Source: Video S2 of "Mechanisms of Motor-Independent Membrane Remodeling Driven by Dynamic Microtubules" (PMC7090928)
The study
The authors mix purified components in a flow chamber, without cells, to examine how membranes and dynamic microtubules interact. Giant unilamellar vesicles (GUVs, mostly POPC, slightly deflated so tension is low) are added to microtubules growing from stabilised seeds fixed to the glass, with the plus-end-binding protein EB3 and His-GFP-MTLS. The latter is an engineered dimer that binds EB3 and, weakly, microtubule shafts; its His tag attaches it to nickel lipids in the GUV. No motor protein is listed for this movie.

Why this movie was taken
It follows one GUV in contact with microtubules over time. Red: membrane (Rh-PE) and also mCherry-EB3, which share this colour. Green: His-GFP-MTLS. Cyan: microtubules (SiR-tubulin). Single merged panel, TIRF microscopy, channels taken one after another every 3 s; the printed clock runs from 0 to 276 s. Scale bar 5 µm. The exact protein concentrations for this movie are not stated.

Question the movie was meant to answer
What happens over time to the shape of the vesicle membrane in contact with microtubules, and where is the linker protein found?

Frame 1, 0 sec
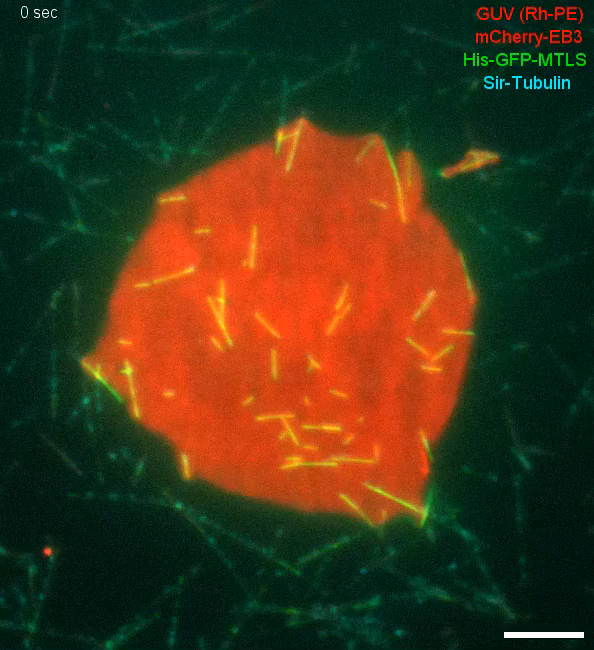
The giant vesicle is a motor-free stand-in for an organelle membrane: a fluid, slightly slack bilayer that can be deformed by small forces. Microtubules grow from seeds fixed to the glass, adding GTP-tubulin at their ends, and EB3 prefers the young lattice there. His-GFP-MTLS bridges the two systems, holding nickel lipids through its His tag while binding EB3 and, weakly, the shaft. Because those lipids diffuse, membrane-bound linkers can gather wherever a microtubule touches the bilayer. The experiment asks whether such weak, renewable bonds let microtubules reshape membrane, either by a growing tip carrying it forward or by membrane spreading along a shaft.

Coupling is already established at 0 s. Beneath the vesicle, whose footprint is about 24 µm wide, linker is concentrated on short, straight microtubule segments, mostly 1–3 µm long, whereas the longer microtubules outside carry much fainter, patchy linker. The segments probably mark adhesion contacts, although the vesicle may also restrict microtubule growth. The footprint is angular, and several corners coincide with linker-rich microtubules, suggesting local pulling or adhesion at the edge. No long tubes are evident yet. Membrane and EB3 share a channel, so a thin line in that channel alone would not prove a tube.

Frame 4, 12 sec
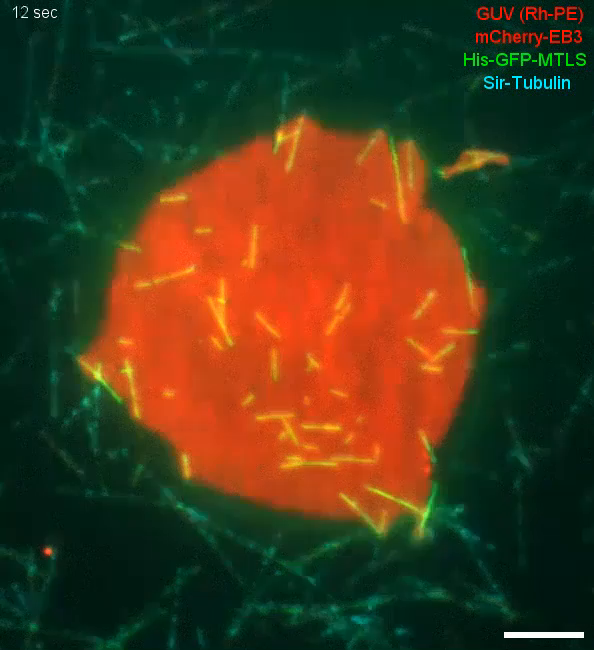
The vesicle is spreading its contact locally, as expected of a slack bilayer held by linkers that can rebind farther along a microtubule. Its edge advances about 0.5 µm beside a linker-rich microtubule on one flank. The small upper lobe and the lower corners also push outward by roughly 0.5–1 µm, and the separate membrane fragment lengthens by a similar amount. These advances, about 2–5 µm/min, are compatible with growing tips carrying membrane, but adhesion spreading along existing shafts fits equally well.

On the opposite flank, a short linker-rich segment appears where the membrane edge has moved outward, suggesting that new contact lets membrane-bound linker gather there. The microtubule beside the upper lobe straightens, so membrane and filament are probably exchanging lateral force, although thermal bending could contribute. The interior segments barely move or lengthen, consistent with glass-anchored seeds whose growth is limited under the vesicle. No long tube has formed.

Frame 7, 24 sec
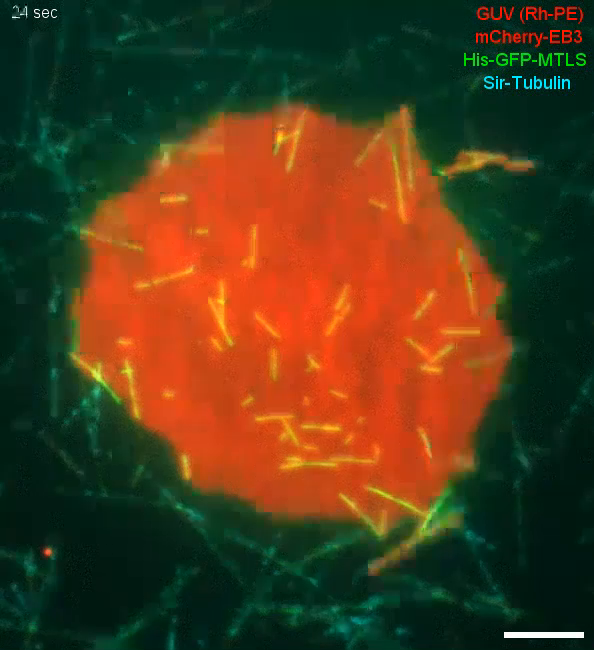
The vesicle's contact zone is now expanding much faster, as its slack membrane spreads over neighbouring microtubules. Both flanks, the upper shoulder and the upper lobe advance about 2 µm in 12 s, roughly 10 µm/min. That exceeds the few µm/min typical of microtubule growth with EB3 in vitro, so adhesion along existing shafts, with linkers rebinding ahead, now looks likelier than carriage by growing tips. The lower-left edge barely moves, so spreading is uneven.

Linker follows the membrane. The short segment on the left flank lengthens from about 1.5 to 4 µm as the bilayer covers it, and a faint segment appears at the new right-hand corner. Interior segments stay fixed, suggesting membrane flows past anchored filaments.

A narrow strand reaches about 4 µm beyond the lower corner, and the detached fragment elongates by about 1.5 µm. The strand is probably a membrane tube, but EB3 shares its channel, and a tube could also have settled into the TIRF layer. The larger footprint probably reflects flattening, not added lipid.

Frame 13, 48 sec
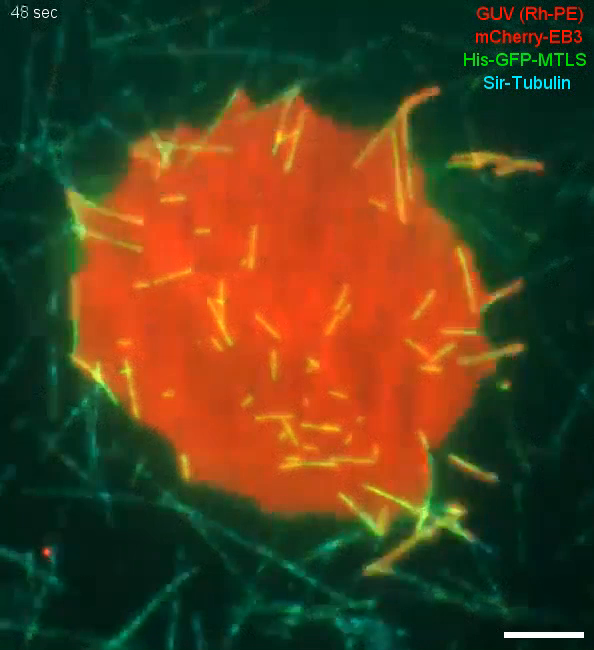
The vesicle is now redistributing membrane rather than simply spreading, so the general expansion noted at 24 s was temporary. Its right and lower-right edges retreat by about 1–2 µm, mostly by 36 s, while the upper and upper-left margins advance into pointed corners along microtubules. Spreading has probably used up slack, raising tension so that weakly held membrane recoils between filaments.

Where linkers hold it, membrane resists that recoil. Linker-rich spikes remain on microtubules crossing the retreating right flank; one tip even moves outward slightly. A separate segment below them may be stranded membrane, or still joined by a tube above the TIRF layer. The concave lower-right edge is lined by a linker-bearing arc, probably a microtubule bent by membrane tension.

The upper-right lobe extends a narrow, bent process about 2 µm, roughly 5–6 µm/min. In another recording that appears to follow this same process with tubulin shown alone, a microtubule already lies about 2 µm ahead of the membrane, so sliding along an existing shaft is the better explanation here. A curved stub at the lower right likewise points along a microtubule already visible well beyond it. Interior linker segments stay put, so their filaments are anchored while the bilayer rearranges around them.

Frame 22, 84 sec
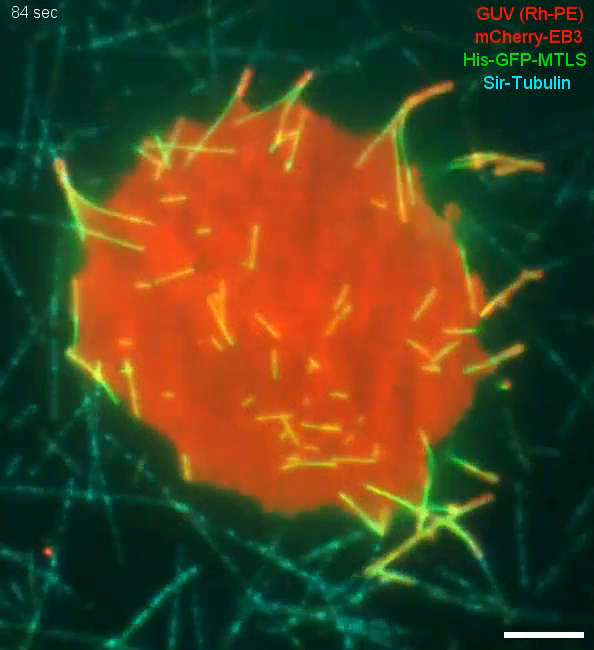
The vesicle has shifted from broad spreading to drawing narrow processes from its pointed corners, while its main footprint shrinks only about 3%. The upper-left corner lengthens by about 2 µm and the two upper corners by about 1–1.5 µm, or roughly 2–3.5 µm/min. These processes need not share a mechanism. The curved lower-right branch gains about 1 µm along a microtubule already visible for several micrometres ahead, so its membrane is spreading on an existing shaft. The straighter branch that emerges beside it gains nearly 2 µm with no microtubule distinguishable ahead. Its 3 µm/min is close to the 3–4 µm/min of a membrane-free microtubule growing outside the lower-left margin, so a growing tip probably carries it.

The upper-right process has slowed, gaining only 0.9 µm. The other recording of what appears to be this process shows its membrane catching up with the visible end of its microtubule, as expected if a sliding tube can go no farther than its track.

Linker runs along the stalks, whereas several tips are richer in the membrane/EB3 signal, as expected for an EB3-rich growing end or for membrane there. At the upper-left and upper-right corners, filaments bend and converge into one process, probably drawn together by the membrane's tension and shared linkers. A small membrane bud also appears and persists on the right shoulder. The lower right-flank spike and the interior contacts stay put.

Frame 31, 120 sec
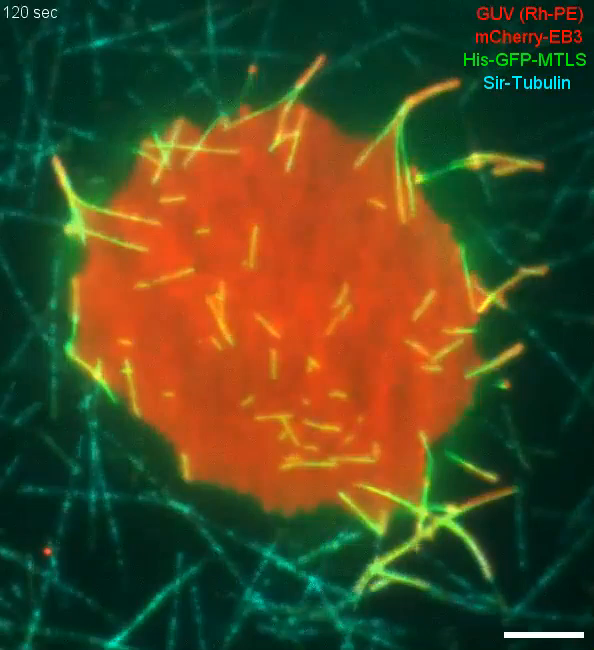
The vesicle's processes now have different fates while its main footprint stays nearly constant. The two lower-right branches each gain about 1.3 µm and the right-hand upper process about 1.2 µm, or roughly 2 µm/min. The curved branch is still following a microtubule visible ahead of it, so its steady rate reflects spreading along a shaft; the straighter branch still shows none ahead and may be carried by a growing tip. Speed alone does not separate the two. The upper-right process gains only about 0.5 µm and the upper-left one stalls. A short cross-arm emerges from the upper right-flank spike by 120 s, pointing along a microtubule that already runs outward there.

Between 108 and 120 s, the left-hand upper process loses most of its stalk, leaving a small dot near its former tip joined by a faint linker-bearing strand. Because the tip stays in place and linker still bridges the gap, the stalk may have drained, or lifted or swung out of the TIRF layer; microtubule depolymerisation is also possible.

The "detached" fragment now shows a sharp linker-rich thread to the vesicle, ending in a bright spot at its edge. It had been a blur, so an existing connection probably settled toward the glass; the fragment may never have been separate. Whether the thread is tube, microtubule or both is unresolved. The right-shoulder bud vanishes by 96 s, probably reabsorbed, though it could have detached.

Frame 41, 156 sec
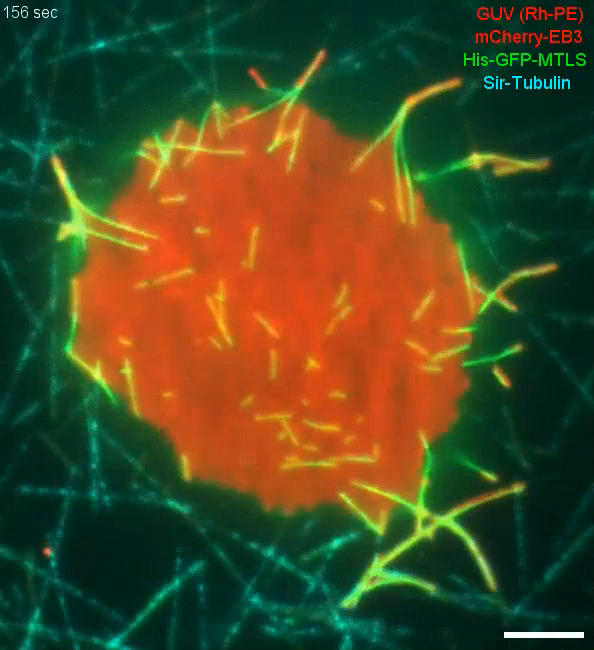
The vesicle's outgrowth is slowing and its processes are being remodelled. The two lower-right branches gain about 0.8 µm in 36 s and the upper arm of the right-flank fork 0.6 µm, near 1 µm/min; the right-hand upper process gains only 0.3 µm, and the large upper-right process stalls. The curved branch and the fork's lower arm are slow although microtubule is visible ahead of both, so track is not what limits them. Rising membrane tension, or scarce spare membrane, is the likelier brake. Free microtubules remain dynamic: one outside the lower-left margin, after growing at about 3 µm/min, loses over 5 µm between 132 and 144 s, probably a catastrophe.

On the right flank, the vesicle edge retreats nearly 1 µm around a spike whose tip stays put. Its stalk keeps linker but loses most of its membrane/EB3 signal, so its membrane has probably drained or narrowed, or EB3 has left an ageing lattice. The small deposit below becomes a rod that meets this spike by 132 s, then separates from it in view.

The isolated lower segment fades from its vesicle side while its far tip holds. The upper dot becomes a roughly 1.5 µm rod without recoiling, and a linker-bearing thread now joins it to the base of the neighbouring upper process. Its stalk has therefore probably swung across and zippered onto its neighbour rather than disappeared.

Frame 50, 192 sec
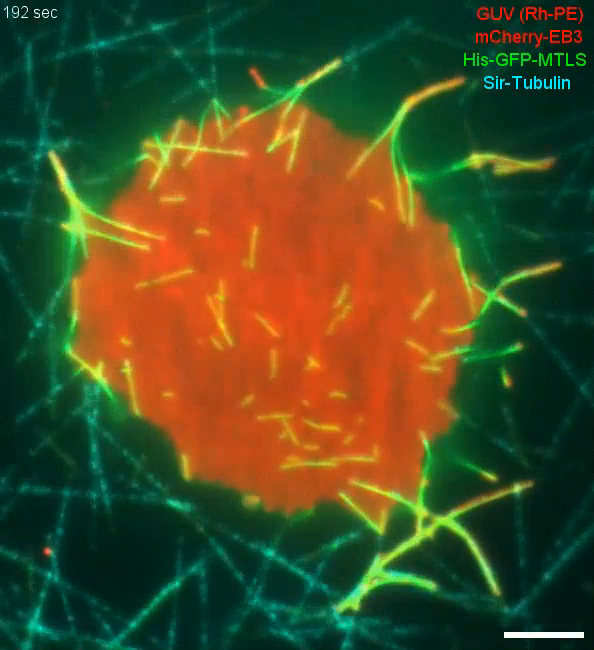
The vesicle is near a balance between outward pull and membrane tension, with outgrowth still slow and remodelling mainly lateral. The lower arm of the right-flank fork gains about 0.7 µm in 36 s, and its upper arm and the two lower-right branches only about 0.4–0.5 µm, or roughly 1 µm/min. The fork's lower arm advances directly along a microtubule visible beyond it, so this is membrane spreading on an existing shaft rather than being carried by that filament's end. The longest branch, whose tip has met a crossing microtubule, has nearly stalled there.

After 168 s, the right-hand upper process swings sideways by about 20° with little change in length, lining up with a microtubule that already ran outward from its base. Shared linkers probably zipper the filaments together, though tension could also turn a flexible stalk. The process now has a ready-made track ahead of it.

The lower-right margin recoils by about 0.5 µm, while an interior segment there extends outward alongside the static spike, and a faint linker-bearing segment appears at the edge by 192 s. A rounded patch carrying linker and membrane/EB3 signal appears at the lower margin by 180 s and persists, perhaps a small membrane lobe or new contact. Most interior segments stay anchored.

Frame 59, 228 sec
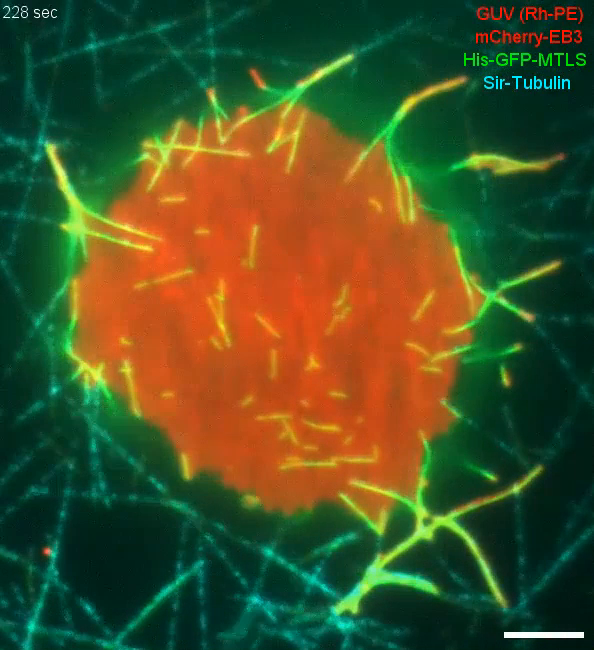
The vesicle keeps a nearly constant footprint while a few processes still lengthen, so outward pull and membrane tension are balanced overall but not at every tip. The longest lower-right branch gains about 1.1 µm, and its curved neighbour and the right-hand upper process about 0.8–0.9 µm each, or 1.3–1.8 µm/min. The upper process resumes advancing along the microtubule it has just joined, which is visible beyond its tip, and the curved branch still follows its own track; both are spreading along existing shafts. The longest branch bends past the crossing microtubule and by 216 s heads along another filament visible beyond its tip, so it too has probably found a track. The stalled upper-right process has no such track to follow if it has reached its microtubule's end.

A small spike on the upper-left shoulder lengthens by nearly 1 µm, ending in membrane/EB3 signal. The linker-rich thread to the right-hand fragment fades, leaving only a short remnant beside the fragment. The fragment does not recoil; its far tip advances about 0.7 µm, so linkers probably anchor it to local microtubules. The thread may have broken or lifted out of the TIRF layer.

At the lower-left corner, linker-rich segments rearrange into a star-like cluster by 204 s, probably through filament crossing and shared binding. Most interior contacts remain fixed.

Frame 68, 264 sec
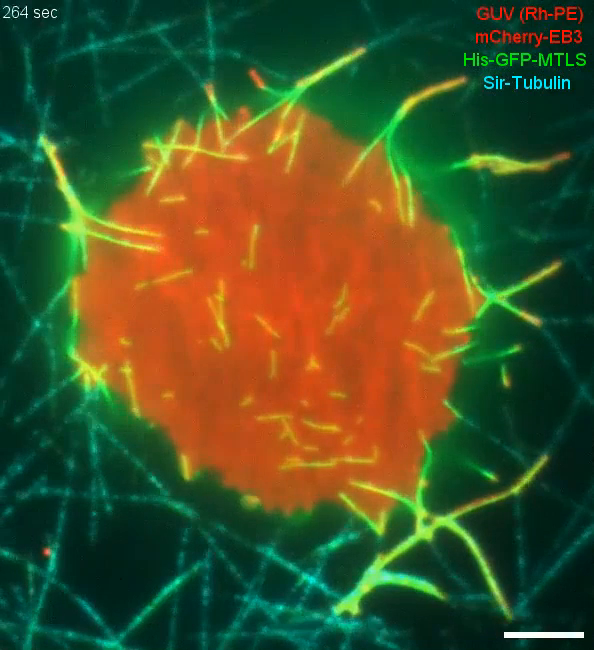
The vesicle's footprint still creeps inward, by about 1%, while selected processes move outward, so slow outgrowth continues close to the overall balance with membrane tension. The right-hand upper process gains about 0.8 µm in 36 s, the longest lower-right branch and its curved neighbour about 0.7 µm each, and the upper-left corner about 0.5 µm, or 0.8–1.4 µm/min. The upper-right process and the upper arm of the right-flank fork stall.

A microtubule outside the lower-left margin offers a useful comparison. It carries no obvious membrane, and its free end extends about 2–2.5 µm over the same period, near 4 µm/min. Tubulin addition is therefore probably not exhausted throughout the chamber. The upper process and the curved branch advance along filaments already lying ahead of them, so they need no new tubulin; membrane tension or limited spare membrane is their likelier brake. One free filament is weak evidence, however, and its end could partly have settled into the TIRF layer.

Linker remains concentrated along the stalks and fixed interior contacts, while this membrane-free filament carries little, as expected if membrane-bound linker gathers where bilayer and microtubule meet. The linker haze just outside the vesicle margin is now about twice what it was in the first minute, while the distant field has changed much less. Linker is probably still accumulating on the vesicle, including membrane above the glass.

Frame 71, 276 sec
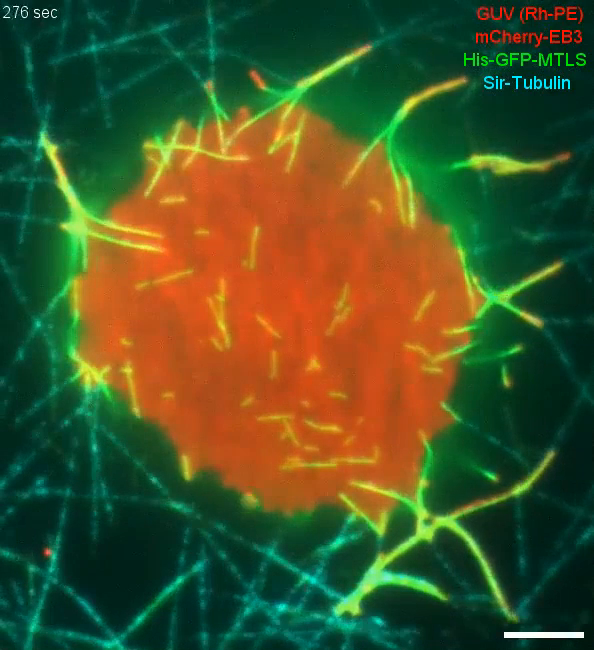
The vesicle ends the movie with its footprint and interior contacts essentially unchanged over the last step, while a few microtubule-associated processes still creep outward. The longest lower-right branch gains about 0.5 µm, and its curved neighbour and the right-hand upper process about 0.3–0.4 µm each. That is roughly 1.7–2.5 µm/min, but one 12 s step is too short to establish acceleration. The upper-right process stays stalled and the right-flank fork barely advances, so track, resistance or growth state probably still differs between individual tips.

A short upper spike loses much of the membrane/EB3 signal behind its tip, leaving a dot with the linker-bearing stalk in place. Its membrane may have drained or narrowed, or EB3 may have left an ageing lattice.

With no motor listed, the system sustains extended processes with linker along their stalks. Several of them follow microtubules that lay ahead of the membrane before it arrived, so many weak, renewable bonds are enough to spread membrane along existing shafts against tension. Growing tips may have carried others, best argued for the early part of the longest branch, where no filament could be seen ahead. The shared membrane/EB3 channel still leaves the membrane content of some tips uncertain.

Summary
Mobile linkers join a slack, fluid membrane to microtubules through many weak bonds with EB3 and the shaft. No motor is listed, so force probably comes from adhesion and tip growth, opposed by membrane tension. At 0 s, linker already marked short filaments beneath an angular vesicle about 24 µm wide. By 24 s the footprint had grown by over 20%, with edges moving at about 10 µm/min, faster than microtubules typically grow with EB3 in vitro, which favours adhesion along existing shafts. By 48 s some margins had recoiled between filaments, leaving linker-rich spikes. From 48 to 120 s, narrow processes extended from corners at about 2–3.5 µm/min and formed a branched network at the lower right; a curved branch there followed a microtubule already visible ahead. After 120 s most slowed to about 1–1.5 µm/min or stalled, while some stalks swung, converged or lost membrane/EB3 signal. One upper process swung onto a neighbouring microtubule after 168 s, then advanced along it. By 276 s the longest lower-right branch reached about 9 µm from its junction. The footprint shrank slowly, by about 10% from its peak, probably because tension drew its edge inward and membrane moved into processes.

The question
The membrane changes from a compact, angular footprint (0 s) to a spread one with pointed corners (48 s), then to a vesicle with long, partly branched processes (120–276 s). Linker concentrates along microtubules touching membrane, both beneath the vesicle and along process stalks. It is not confined to tips, and microtubules away from the vesicle carry much less. In the same study's vesicle-free movie, linker instead sits mainly as spots at microtubule ends, so membrane contact shifts it onto shafts.

The movie answers the shape change and linker location clearly, and the mechanism in part. Spreading along existing microtubules is well supported for the curved branch, the late upper process and the lower arm of the right-flank fork, where tubulin lies ahead of the membrane. Another recording of what appears to be the upper-right process shows the same, and the tube stops near the visible microtubule end. The longest branch first advanced with no microtubule visible ahead, so tip growth is plausible there. Speed does not separate the two, since slow processes also spread along shafts. Membrane and EB3 share a channel, so some thin processes, especially at their tips, cannot be confirmed as tubes.

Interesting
1. Most filaments beneath the vesicle stay short and fixed from 0 to 276 s, while those outside form longer, denser arrays. The membrane may block growth or tubulin supply, or dense linker may stabilise short contacts. In another movie of this study, whose label lists EB3 but no linker, long microtubules lie beneath the vesicles, so a bilayer alone need not prevent them. The contrast is clear, the cause uncertain. Test: track growth under vesicles with and without linker, and measure fluorescent tubulin recovery beneath them.

2. Filaments converge into shared processes at the upper-left and upper-right corners (48–276 s), and stalks align near the top after 168 s. Membrane tension and linker crossbridging could bundle microtubules, and by joining filaments give membrane new tracks. I am moderately sure of convergence, less of its cause. Test: vary tension, and add linker to microtubules without vesicles.

3. The static right-flank spike keeps linker while losing membrane/EB3 signal (120–228 s). Membrane may drain while linker stays on the shaft, or EB3 may leave ageing lattice. Confidence is low, since the stalk could also tilt out of the TIRF layer. Test: label membrane and EB3 separately, image in three dimensions, and bleach linker to measure exchange.

